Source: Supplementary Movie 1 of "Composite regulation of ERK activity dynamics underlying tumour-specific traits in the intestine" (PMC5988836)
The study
The authors use a FRET biosensor to follow the activity of the kinase ERK in single intestinal epithelial cells, in living mice and in cultured organoids, and test how growth factor receptors and Wnt signalling affect it.

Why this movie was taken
It is part of the basic description of ERK activity in the living tissue; no drug treatment is mentioned for it. The mouse is transgenic and expresses EKAREV-NLS, a nuclear ERK biosensor, in all tissues. Under isoflurane anaesthesia, the small intestine was drawn out, fixed on the stage and imaged with an inverted two-photon microscope. The paper describes this time-lapse imaging as being of intestinal crypts. Colour shows the FRET/CFP ratio, from blue (low ERK activity) to red (high); brightness shows CFP intensity. Single panel after a title card. Each frame is a maximum projection of 16 z-sections spanning 30 µm. Clock in minutes:seconds, last frame 58:31. Scale bar 50 µm.

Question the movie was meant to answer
How does ERK activity in individual cells behave over about an hour, and is there any relation between neighbouring cells?

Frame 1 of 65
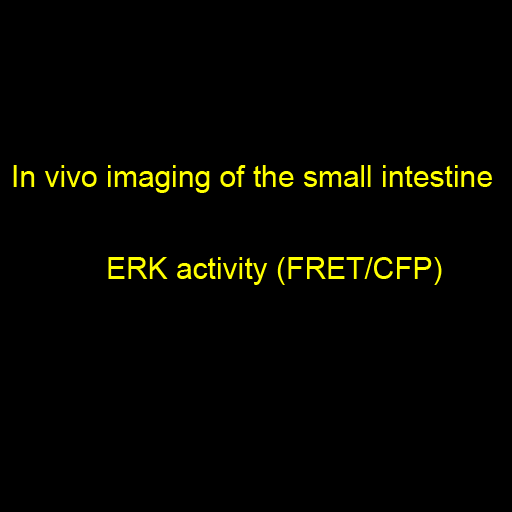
The small-intestinal epithelium is a single cell layer that renews itself within days. Stem cells at the crypt base, wedged between Paneth cells, feed transit-amplifying cells that divide, differentiate and move toward the villus. Growth factors from Paneth cells and the surrounding mesenchyme, EGF among them, act on ErbB receptors and drive the Ras–Raf–MEK–ERK cascade, which supports proliferation and survival; phosphatases and negative feedback switch it off again.

EKAREV-NLS reports this balance in each nucleus. When ERK phosphorylates its substrate peptide, the sensor folds and FRET/CFP rises; dephosphorylation reverses it, so the ratio can follow rises and falls over minutes. Because all tissues express the sensor, stromal and immune nuclei may also appear beside the epithelium.

The movie asks whether cells in an unstimulated crypt hold steady ERK levels or fluctuate, and whether neighbours behave alike. Known from other epithelia, an active cell can shed EGFR ligands that activate the cells around it, so coupling is plausible. Shared exposure to a niche signal could also make neighbours similar.

The tissue's state cannot yet be judged: this frame is only the title card, naming the small intestine and the FRET/CFP readout, with no nuclei shown.

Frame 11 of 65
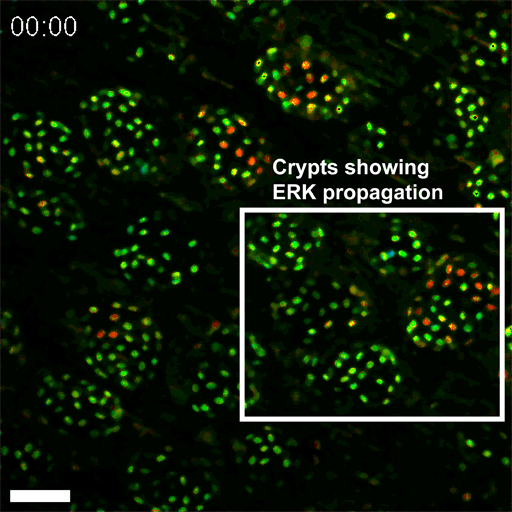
Each crypt appears as a rounded cluster of nuclei, and even without an added stimulus its cells hold different levels of ERK activity. Most nuclei have a moderate-to-low FRET/CFP ratio, while a minority are strongly active. These active cells are unevenly shared: several crypts contain a group of them, whereas others nearby are almost uniformly low. A signal reaching all crypts equally, such as a circulating factor, would not by itself explain that.

In the crypt at the right of the boxed area, many high-ERK nuclei lie together along one side, while much of the opposite side is lower, with a few active cells scattered among quiet ones. Such a patch could be a local burst of ErbB ligand release caught partway, but a stable difference in cell type or niche exposure would look the same. The authors' label announces propagation, yet this is time zero, so spread is not shown yet. Dim, elongated nuclei between crypts are probably stromal or muscle cells.

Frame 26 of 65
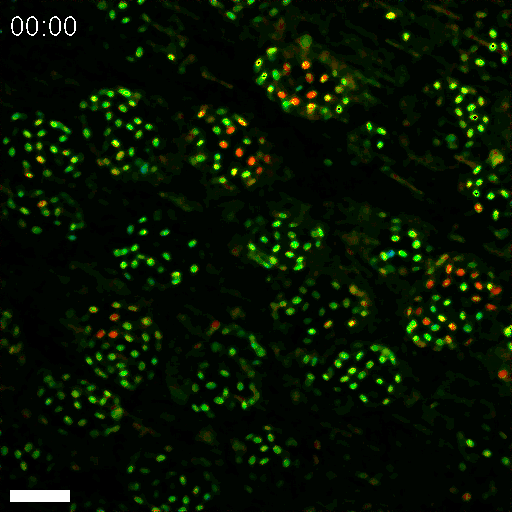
No time has passed for the tissue. The clock still reads 00:00 and every nucleus keeps its position and FRET/CFP ratio, so this is the same starting state with the authors' label removed. The unchanged pattern is therefore not evidence that ERK activity is stable.

The unobstructed view does add to the baseline. The crypts around the active one are mostly low to moderate, so its high ERK activity is not shared by the whole neighbourhood. In the small crypt just beside it, one nucleus has a very low ratio right next to a moderately active neighbour. ERK is therefore set partly cell by cell, even within one crypt, perhaps through differences in cell type, receptor level or recent signalling history. If ERK activity does propagate, quiet cells bordering the active patch should rise in turn as time advances; a fixed niche difference would leave the patch where it is.

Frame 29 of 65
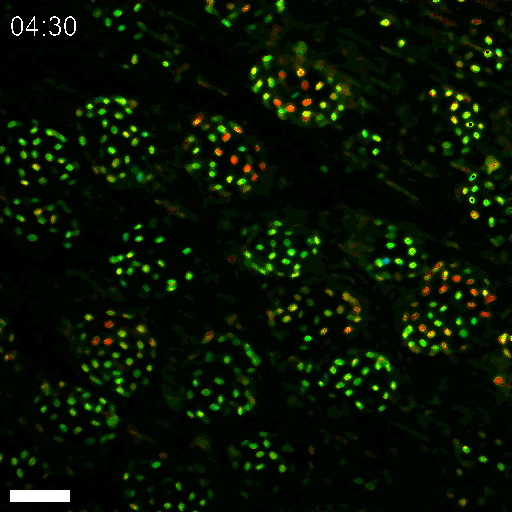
Over these four and a half minutes most cells keep their ERK state, so the high activity is sustained for at least minutes rather than flickering. In the crypt at upper centre-left, the same interior nuclei stay strongly active beside low neighbours, and only a cell at its upper rim clearly rises. In the largest active crypt the active patch also persists without an obvious advancing edge.

Smaller changes occur elsewhere. In the crypt just beside that active one, a few cells along the facing side climb to a higher FRET/CFP ratio, while its other cells change less. In the uppermost crypt, one highly active cell falls to a moderate level. ERK is therefore rising and falling cell by cell, probably as receptor input and negative feedback shift. Rises next to already raised cells would fit local ligand sharing, but they are too few to show propagation. In other epithelia ERK pulses often last ten minutes or more, so this persistence does not yet rule out pulses.

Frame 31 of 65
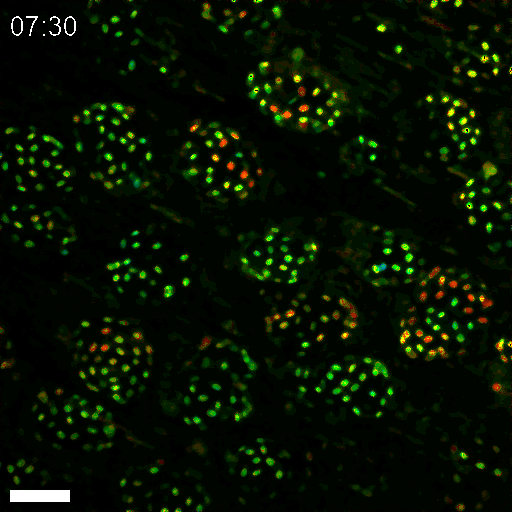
Groups of neighbouring cells are now raising ERK activity together, the first sign here that a high-ERK region can grow. In the largest active crypt, cells along the lower rim, on the side facing the neighbouring crypt, climb over two successive time points from low or moderate FRET/CFP ratios to high ones, next to cells that were already raised. Their clustering fits local release of ErbB ligands, but a shared input reaching that rim would also fit, and no ordered cell-to-cell front is resolved. Several interior cells stay low despite active neighbours, so contact with an active cell is not sufficient; they may be refractory or of another cell type.

In the adjacent crypt, cells on the side away from the large one also rise, so activation there probably has its own local source. Elsewhere single cells fall, including one in the uppermost crypt, so inactivation takes only minutes. This turnover argues against a purely fixed niche pattern, although the core active cells in several crypts persist.

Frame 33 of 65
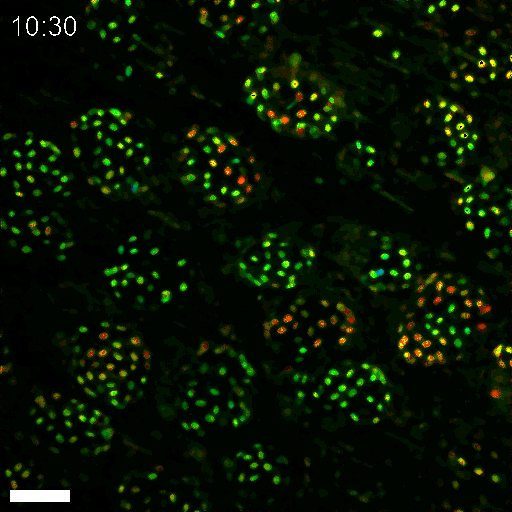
ERK activation is recruiting whole groups of cells in three crypts at once. In the largest active crypt, neighbouring cells along the lower rim go from mixed intermediate ratios to almost uniformly high over three minutes, while the opposite rim stays strongly active and the interior between them stays low. No continuous wave therefore crosses this crypt, although activity could travel around its rim.

The smaller crypt beside it fills in more completely. Its facing rim was raised first, then cells on the far side, and now interior cells between them switch on too, leaving only a couple of cells near its lower end low. In the lower-left crypt, activity extends from a few upper cells into the middle, while the lower pole stays low. Both patterns fit local ligand sharing, although staggered responses to a common input could look alike.

Other bordering crypts remain low, which suggests that any activating signal is mostly confined to each crypt's epithelium. In the upper centre-left crypt, the same cells stay high beside low neighbours for over ten minutes; these may be a distinct cell type with sustained ERK activity, though the sensor alone cannot identify them.

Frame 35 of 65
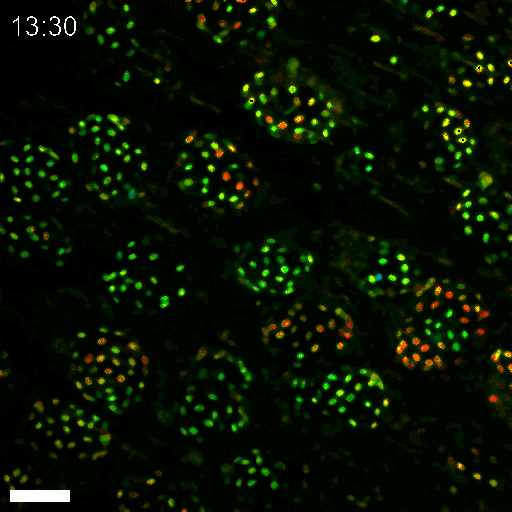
The lower rim of the largest active crypt now holds its activity as a block. Cells that were still climbing at the previous time point reach uniformly high FRET/CFP ratios, while the low interior cells are not recruited. The high state has therefore lasted several minutes, so negative feedback has not yet overcome the input there. Cells on the opposite side also remain strongly active, so the two sides are on together around a quiet centre.

Elsewhere inactivation is cell by cell. One strongly active interior cell in the uppermost crypt drops toward a moderate ratio, and in the upper centre-left crypt a moderately active interior cell declines beside two cells that stay high. Neighbours sharing the same surroundings thus switch off independently, probably through differences in receptor input or phosphatase activity. In the crypt below the large active one, a few cells spaced along one side of the rim rise slightly at the last time point, too briefly to call spread.

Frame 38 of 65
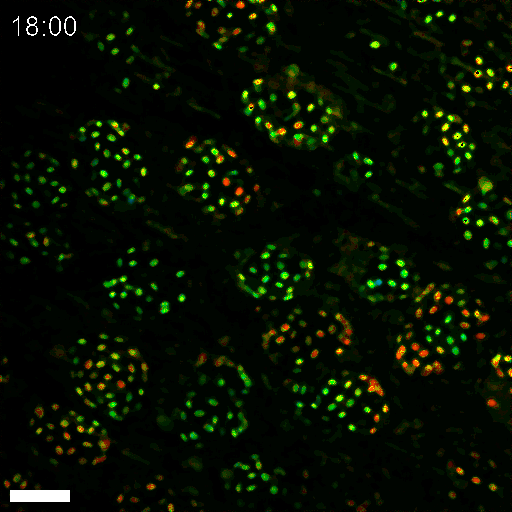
A new patch of ERK activity is igniting in the crypt just below the large active one, and it takes in one whole side of the rim within about four minutes. The slight rise I called too brief last time was its onset. Cells spaced down that side lead, reaching high ratios by 15:00 to 16:30. The cluster at the corner nearest the large crypt stays moderate until 15:00 and then jumps by 16:30, together with a cell just along the top. The interior stays largely low to moderate, so the rim fires first. Its cells may be exchanging ErbB ligands, but such near-simultaneous firing also suits one local stimulus reaching that whole side. Because the leading cells extend away from the large crypt, a signal crossing from it is not clearly the trigger.

The lowest-left crypt rises more diffusely, with no clear starting cell. In the upper centre-left crypt, two interior cells remain high throughout, consistent with sustained activity rather than pulses.

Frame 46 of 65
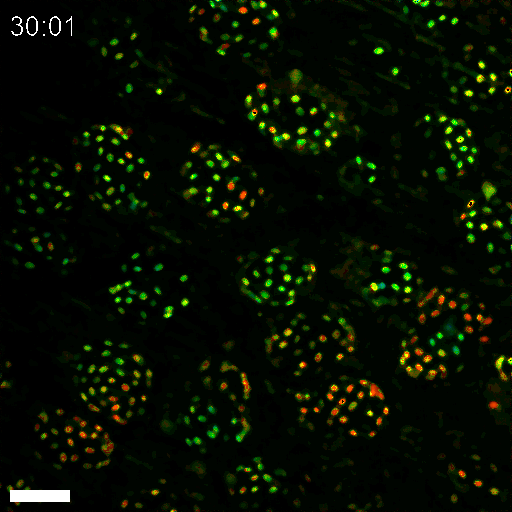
ERK activity now crosses almost a whole crypt, the clearest propagation so far. In the crypt below the large active one, the rim stays high while cells next to it switch on at about 19:30, central cells by 22:30 to 25:30, and the far-side cells by 25:30 to 28:30. That is roughly 60 µm in 12 minutes, about 5 µm per minute, faster than the 1.5 µm per minute of EGFR-dependent waves in mouse epidermis (PMC4337632). The order fits a relay in which each activated cell probably sheds ErbB ligand onto the next, although a diffusing factor remains possible.

Two further ordered changes appear. In the lower-left crypt, the upper cells fall and the lower pole lights, so activity has moved across it. In the crypt on the other side of the spreading one, activation travels down the facing rim from its upper end, while the interior stays low. The crypt beside the large one begins to ease on its once-high rim.

The large crypt's central cells still resist recruitment. Three of them lose their compact nuclear signal in turn, at 25:30, 27:00 and 30:01, leaving a dim glow; mitotic release of the sensor would do this, but so would nuclear rupture.

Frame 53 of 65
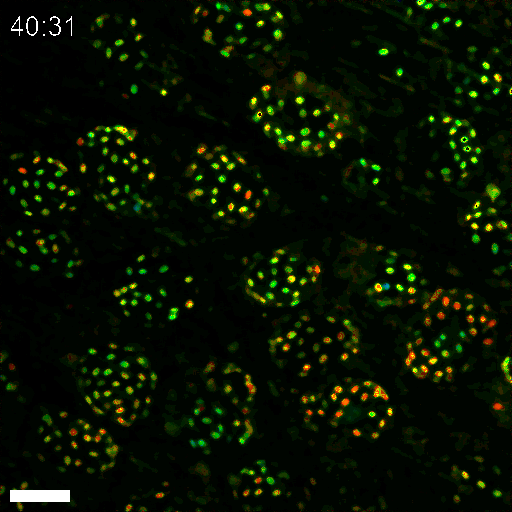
The swept crypt is holding its activity and only its starting side begins to recover. The rim cells that lit first slip toward intermediate FRET/CFP ratios by about 40 minutes, while most central and far-side cells, activated later, stay high. This is what negative feedback with a delay in each cell would give. Two neighbouring central cells lose their compact nuclear signal, at 31:31 and about 36:00, and leave a dim, low-ratio haze. Mitotic release of the sensor is possible, but no daughter nuclei form, so rupture or death is too.

In the crypt beside it, activation continues down the facing rim and reaches the lower end by 36 to 39 minutes, having covered about 45 µm since around 24 minutes, roughly 3 µm per minute. Its interior stays largely low, so this relay follows the rim only. The lower pole of the lower-left crypt, lit last, is now declining, and the lowest-left crypt fades broadly, so its diffuse rise was a transient lasting tens of minutes.

Several cells in the lowest crypt rise, mainly near its lower edge, without a clear order. The large crypt keeps its high rim and low centre. In the upper centre-left crypt, one persistently high cell falls, weakening my view that both belong to a fixed, sustained type.

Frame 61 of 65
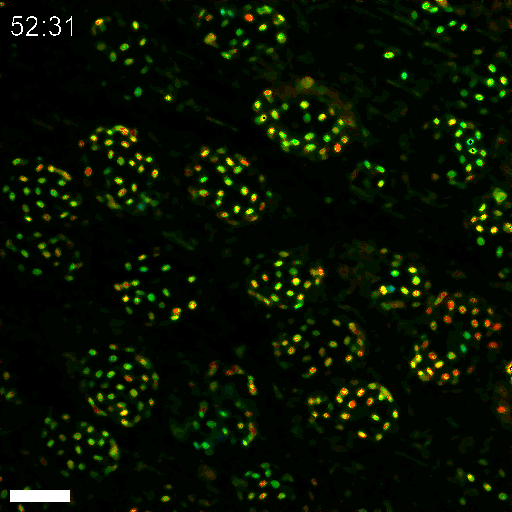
The swept crypt is slowly switching off, roughly in the order it switched on. Over 12 minutes its first-lit rim cells slide to intermediate or lower ERK activity, while most central and far-side cells lag and several are still strongly active. Each cell therefore probably runs its own timed shut-off through feedback and phosphatases, though an earlier loss of ligand at the rim would look the same. The lowest-left crypt also falls to mostly low or moderate ratios. In the large crypt, the lower rim eases from its peak while the opposite rim stays high, so its sides are regulated partly separately.

Elsewhere, the central crypt and one at upper left rise modestly with no visible starting cell, which suits diffuse or asynchronous input better than a relay.

More central cells lose their compact nuclei. In the large crypt, two neighbouring low-activity nuclei draw together and dissolve into a dim signal at about 46 minutes, and in the crypt with the active rim two interior nuclei do so at 43:31 and about 45:00. No daughter pairs appear, so mitosis is only one reading; rupture or death is another. The second persistently high cell in the upper centre-left crypt has now fallen too, so my fixed, sustained cell type looks wrong: these were probably long-lasting activations.

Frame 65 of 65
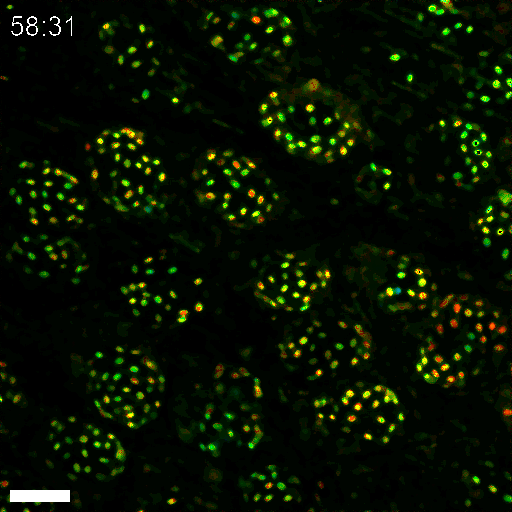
The tissue ends the hour with isolated activations and slow decay, and no new relay. In the upper centre-left crypt, two separated interior cells edge up from moderate toward strong ERK activity by the last frames, while cells lying between them stay low. One of the two appears to be the first of the formerly persistent cells, so a cell that has switched off can climb again. An active cell does not automatically recruit its neighbours; those between may be refractory, less sensitive to ligand, or of another type.

The swept crypt continues to decline, with few strongly active nuclei left about half an hour after the front crossed it, consistent with feedback and phosphatases outlasting the stimulus. In the large crypt, part of the lower rim eases further, yet the opposite rim remains high and the few central nuclei still compact remain low, so sustained and transient activity coexist. Several crypts that were quiet have crept up to intermediate levels, without a starting cell.

Over the hour, then, neighbours are often coupled within a crypt: one crypt was swept from rim to far side, another from upper to lower pole, and a third along its rim. Many cells also change alone. ErbB ligand shedding remains the likely link; without receptor inhibition, this movie cannot prove it.

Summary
Crypt epithelial cells set ERK activity by balancing growth factor input through Ras–Raf–MEK against phosphatases and negative feedback, and EKAREV-NLS reports that balance in each nucleus. From the start, the crypts differed and quiet cells sat beside active ones. By 13:30 the lower rim of the largest active crypt had become uniformly high around a low centre, and the crypt beside it had filled in from its rims to its interior. From about 13:30, one side of the rim in the crypt below fired within about four minutes; activity reached its centre by about 24:00 and its far side by 28:30, roughly 60 µm in 12 minutes. In the lower-left crypt, activity moved more slowly from the upper cells to the lower pole over about 30 minutes, and in another crypt it travelled down one rim. The lowest-left crypt rose diffusely. The share of strongly active nuclei went from about a tenth at the start to a quarter mid-hour, then back to about a seventh. The swept crypt faded from its first-lit rim onward. Local ErbB ligand shedding probably links neighbours during spread, with feedback and phosphatases ending activity, but this movie tests neither.

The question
Partly answered. Individual cells show three behaviours over the hour: lasting high or low activity, activations lasting tens of minutes, and isolated changes within minutes. Neighbours are often related. Frames 35 to 46 (13:30–30:01) show the best case, with cells of one crypt switching on in order from one side of the rim at about 5 µm per minute. Frames 26 to 47 show activity crossing the lower-left crypt, and frames 41 to 52 show a rim-only spread at about 3 µm per minute. Frames 29 to 35 show clustered rises without a resolved front. Coupling is not obligatory: the large crypt's centre stays low beside active cells, and late risers in the upper centre-left crypt (frames 61 to 65) leave cells between them low. A few spreads in one field cannot establish frequency, or separate relay from a diffusing or staggered shared signal.

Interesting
First, the large crypt keeps an active rim around a quiet centre, and about five of its eight or so quiet central nuclei dissolve between 25:30 and 46:31. Central nuclei in two other crypts do the same, some after being active, and no daughters are seen. Mitosis, rupture and death are all possible. In human colonic monolayers, dying cells start ERK waves (PMC9499537), but here the losses in the swept crypt followed its wave. A chromatin marker, a death reporter and lower laser power would separate these.

Second, activity spreads at different speeds and along different routes, sometimes along a rim only, and the swept crypt switches off in roughly the order it switched on. Confidence is good for the order of activation and moderate for the order of decay. Blocking EGFR or ADAM17, or activating ERK optogenetically in a few rim cells, would test a relay with timed shut-off.

Third, one nucleus in the small crypt beside the large one stays at a very low ratio for the whole hour beside moderately active neighbours. It could be a distinct or unresponsive cell. Single-plane tracking, EGF challenge and later marker staining could identify it.

